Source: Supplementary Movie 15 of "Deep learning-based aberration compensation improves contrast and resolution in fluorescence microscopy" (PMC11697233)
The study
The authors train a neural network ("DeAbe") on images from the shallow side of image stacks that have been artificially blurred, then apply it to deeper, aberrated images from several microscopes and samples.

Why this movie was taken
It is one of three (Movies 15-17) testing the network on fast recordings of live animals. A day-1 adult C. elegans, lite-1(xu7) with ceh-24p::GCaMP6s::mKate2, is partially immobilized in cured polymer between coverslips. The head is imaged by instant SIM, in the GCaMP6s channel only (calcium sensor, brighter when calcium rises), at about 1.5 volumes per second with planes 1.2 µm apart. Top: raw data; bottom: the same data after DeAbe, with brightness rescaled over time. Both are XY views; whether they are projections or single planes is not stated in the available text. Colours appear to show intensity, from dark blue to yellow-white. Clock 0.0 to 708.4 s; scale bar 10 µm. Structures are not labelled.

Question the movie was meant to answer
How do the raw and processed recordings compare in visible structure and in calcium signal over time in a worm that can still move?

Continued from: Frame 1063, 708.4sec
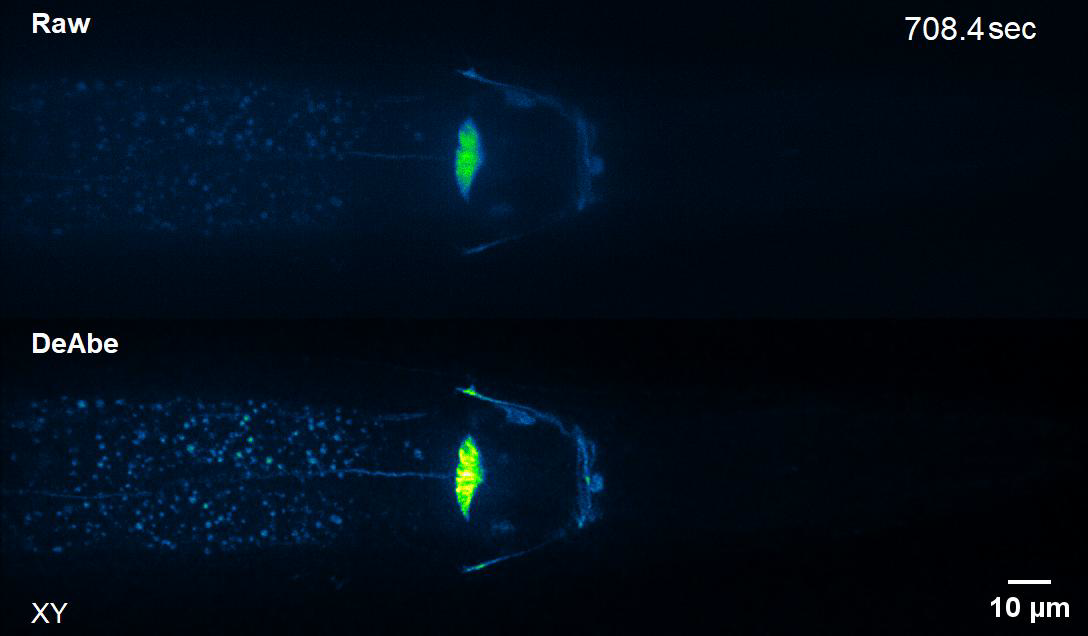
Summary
The worm's head combines neurons around the pharynx, muscles that bend it, and an anterior intestine that signals on its own schedule. At 0–5.3 s, GCaMP6s in the presumed nerve ring fell as a deep bend ended. Further bends up to about 21 s came without ring transients that followed them, so other motor neurons, or undetected calcium changes, probably drove them. The ring dimmed in steps, at about 50–70 s as the pharynx shifted forward and again at about 285–305 s with little change of posture, while the spindle, probably pharyngeal muscle m8, stayed bright. The second step suggests lower neuronal calcium. Posture matters too: the ring brightens whenever the pharynx slides far rearward.

The presumed intestine fired about thirty calcium transients beside the pharynx. Their spacing lengthened from about 18 s in the first three minutes to 23–39 s after 400 s. Once more gut was in view, waves ran forward at roughly 15 µm/s, and from 399 to 504 s every second one stopped 60–85 µm behind the spindle. At 524–528 s one ran backward from the front cells. The pharynx slid repeatedly, stretching and buckling lateral processes joined near the body wall, probably to sublateral cords.

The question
The movie answers this partly. DeAbe makes ring strands (0.0 and 16.0 s), rearward cords (136.1 and 493.6 s) and gut granules (708.4 s) easier to see, and many have faint raw counterparts. The gut transients match closely in time and relative height in the two versions, as does the ring's decline, and bending does not hide them. Absolute amplitude is less secure: at 16.0 s the raw ring is far dimmer than at 0.0 s, but after processing and rescaling it still looks bright, and rescaling changes the processed spindle more than the raw one. Speckle in the spindle and gut may be amplified noise. Without an aberration-free reference, or the mKate2 channel to control for motion and depth, neither structural accuracy nor calcium amplitude is settled.

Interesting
First, front gut cells followed waves arriving every 11–15 s only one time in two, as in tissue that needs longer to recover than the drive allows. Failed waves were often weaker before they stopped, yet one equally weak wave (611 s) succeeded, and the front cells' transients lengthened from 8–9 s to 11–12 s late in the movie. Slow recovery is therefore likely, not proved. The rhythm is faster than the roughly 45 s cycle reported in immobilised worms (PMC9120479); overexpressed IP3 receptor shortens the cycle (PMC9374441), but why it is fast here is unknown. Earlier failures could have been out of view. Imaging the whole gut while scoring defecation, including in gap-junction mutants such as inx-16, would test this.

Second, the ring dimmed while the spindle did not. Neuronal quieting is moderately likely, but posture, rolling or differential bleaching could contribute. GCaMP6s/mKate2 ratios from identified SMD, SIA and SIB cells would separate these.

Third, the pharynx repeatedly deformed the lateral processes as it slid. The motion is certain; whether stretch alters neuronal calcium is a guess. The 132–136 s brightening in one process shortly after a 30 µm slide is only suggestive. Controlled stretching in worms lacking candidate mechanosensitive channels would test it.

